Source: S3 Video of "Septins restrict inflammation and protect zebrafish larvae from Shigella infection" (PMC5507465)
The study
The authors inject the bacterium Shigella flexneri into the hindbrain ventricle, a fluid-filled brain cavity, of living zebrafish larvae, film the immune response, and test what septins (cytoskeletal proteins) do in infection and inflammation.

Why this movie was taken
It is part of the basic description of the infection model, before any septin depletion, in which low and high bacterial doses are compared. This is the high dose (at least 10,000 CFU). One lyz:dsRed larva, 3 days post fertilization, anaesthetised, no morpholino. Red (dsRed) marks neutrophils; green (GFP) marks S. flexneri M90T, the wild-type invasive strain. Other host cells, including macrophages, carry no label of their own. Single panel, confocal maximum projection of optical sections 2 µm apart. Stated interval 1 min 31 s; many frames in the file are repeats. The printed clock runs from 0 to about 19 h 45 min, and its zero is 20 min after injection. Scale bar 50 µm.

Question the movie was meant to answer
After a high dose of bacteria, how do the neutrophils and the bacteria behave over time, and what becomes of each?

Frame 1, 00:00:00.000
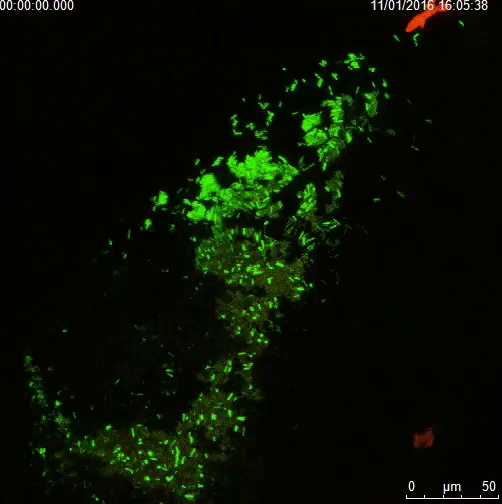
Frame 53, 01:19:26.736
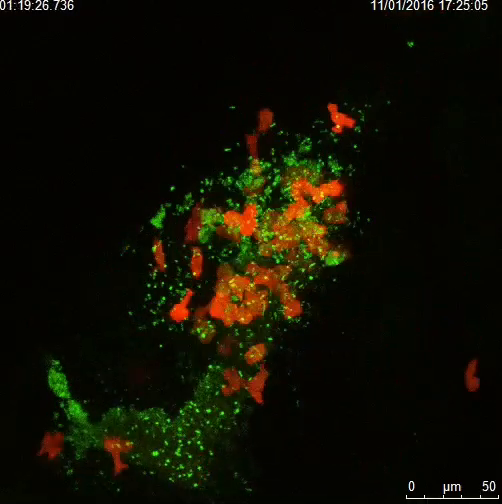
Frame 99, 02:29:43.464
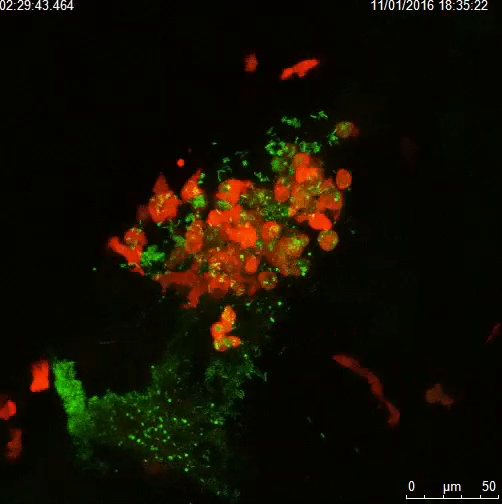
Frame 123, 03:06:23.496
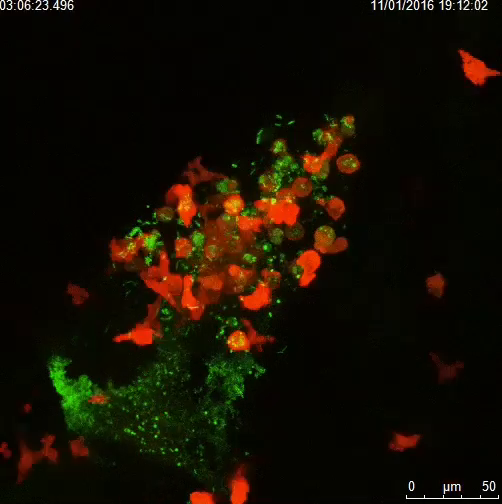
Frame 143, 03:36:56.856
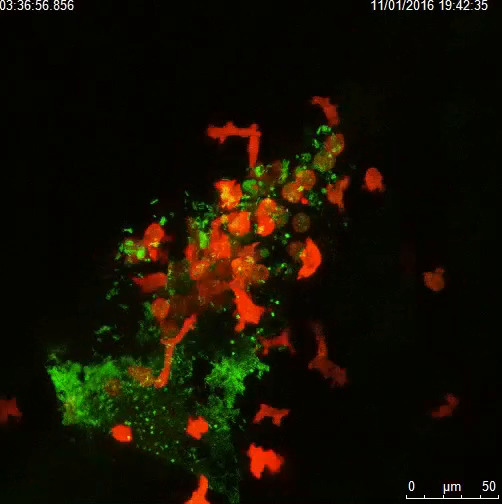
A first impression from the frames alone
Neutrophils leave the carpet without a swarm for about five hours, then swarm at one edge. Seen: both bacterial territories are present from the start. Dozens of neutrophils pack into one, while the carpet gets only brief or single visits until a tight group forms at its ragged margin at about 5 h 36. The second swarm builds around two neutrophils that were already GFP-filled and stationary there from about 5 h 05. Inference: swarms may compete for a shared pool, and arrested loaded neutrophils, rather than bacterial number, may seed a swarm.

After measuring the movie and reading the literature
Neutrophils swarm one bacterial patch hours before another
In one heavily infected fish larva, neutrophils packed onto one bacterial patch within about two hours but massed at the edge of a second only at about five and a half hours, and 22 of 24 tracked stationary, bacteria-filled-looking cells drew no such crowd.

The causes proposed by the first reader could not be tested by perturbation here, and the two tests that the pixels allow came out mostly against them.

What is seen: the larva has two bacterial territories from the first frame, a mass nearer the tip and a thinner carpet below. In single-cell equivalents of red area, the tip reaches 48 at 2-2.5 h, while the right carpet margin stays below 2 on average until 3.5 h and steps up at 5:30, frame 217. This is one event in the only high-dose larva.

Three corrections apply. The carpet was not left alone: groups of six to ten equivalents came and went between 2.5 and 4.5 h. The first loaded neutrophil was in place from about 4:26 and stood an hour without a swarm; the second joined at about 5:09-5:21. And margin green began to rise at 3:12 and more than tripled from its low point before the swarm, while background did not move.

Seeding: of 24 loaded-looking stationary tracks in sparse surroundings, two were followed by a crowd, both in this event and one only after it had begun; before 6 h it is two of 13. Whether the first swarm had a seed was not tested. Competition: the tip and carpet curves are opposed and total red stays about level, as redistribution would give, but the correlation mostly goes on detrending and the carpet gained about twice what the tip lost.

My own reading, that the margin is swarmed after bacterial growth, has evidence against it too. The left carpet was as bright and drew few cells. In S1, S2 and S7 the later patch filled while its bacterial signal was flat or falling. I put it at about even. Depth, access, or unlabelled macrophages may set the site; all are untested.

Staggered first occupation of patches appears in 3 of 5 other movies (S1, S2, S7); in S8 both sites fill together at first, and S6 has one main mass.

The paper prints this larva at 3, 7 and 11 h in Fig 1F, where the shift is visible, but does not discuss it (S1 Fig). Re-routing between clusters (PMC9038224) and swarms around a rounded pioneer in zebrafish (PMC8298094) are published. What is left as new is a measured delay in one larva: a new case of a known kind. More high-dose larvae with optical sections, labelled macrophages and a death marker would be needed to say what sets the site.

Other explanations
1. Arrested, bacteria-filled neutrophils seed the swarm (about 12%). Test run: tracks of loaded-looking stationary objects of at least 30 min in sparse surroundings, frame 121 onward. Came out mostly against: 2 of 24 gained 5 or more equivalents, both in this one event, one of them starting at frame 217 when the swarm had begun, so 1 independent case. Limited to starts before about 6 h, when neutrophils were plentiful, it is 2 of 13; for tracks of at least 20 min 2 of 35, of at least 45 min 1 of 12. For: two loaded cells lie at the centre and cells gather within 10-20 min of their pairing; one further margin track (frame 155) gained 3.4. Limits: threshold chosen after seeing the swarm; crowded sites excluded; red-over-green coincidences possible; whether the first (tip) swarm had a seed was not tested; cell death not labelled.
2. Competition for a shared pool (about 15% as a cause). For: tip and carpet red are opposed (r -0.66 at 3-5.4 h, -0.73 at 5-6.6 h); the tip fell from 48 to 26 before the second swarm while total red in view stayed at 46-56, which redistribution would give. Against: detrended r is -0.25 and -0.15, frame-to-frame changes correlate positively, 0.24 and 0.37; from 5-5.5 to 6-6.5 h the tip lost about 7 and the carpet gained about 15, with some arrivals from the lower side.
3. Different depth or barrier (about 15%, compatible with the main reading). Neutrophils overlap the carpet from frame 19, but overlap in projection does not prove contact. Untested.
4. Unlabelled macrophages or their death call neutrophils (cannot tell). Dark round voids appear at the margin; in S1 red macrophages are at the lower-left patch before neutrophils collect.
5. Display, gain or drift artefact (<3%).

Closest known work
Nearest opened: PMC9038224, review 2022: neutrophils leave clusters and re-route to others; pioneers and lytic death amplify swarms, though swarms can form without death. Same: sequential swarms and pioneers as general ideas. Differs: passages read do not treat hindbrain Shigella.
PMC8298094 (opened), Isles 2021: in zebrafish tailfin wounds a rounded, non-motile pioneer becomes the focus of a swarm; transient clusters form, dissolve and re-form; a swarm around S. aureus in the otic vesicle is shown. Same: rounded stationary cell at the focus. Differs: mainly sterile wound; no two-patch bacterial comparison in the passages read.
Left as new: only the measured timing on two patches in one high-dose Shigella larva.
Abstracts only: PMC7372224 (calcium alarm from clustered neutrophils); PMC10184671 and PMC3764221 (Shigella-zebrafish imaging); PMC7184738 and PMC9576560 (swarming on large targets).

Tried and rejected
Gain change or drift as the source. Shared-pool anticorrelation (mostly lost on detrending). Seeding by loaded cells as a general rule (2 of 24 tracks, one event). Bacterial brightness alone (left carpet; S1, S2, S7; tile correlation only 0.31). My earlier count of 4 of 5 movies with staggering: S8 removed because its two sites fill together at first. Cell-by-cell flux was not attempted. The first measurement of other movies failed for memory and was repeated with fewer frames; S1 bacterial values near 7-7.5 h there are spoiled by a bright frame.

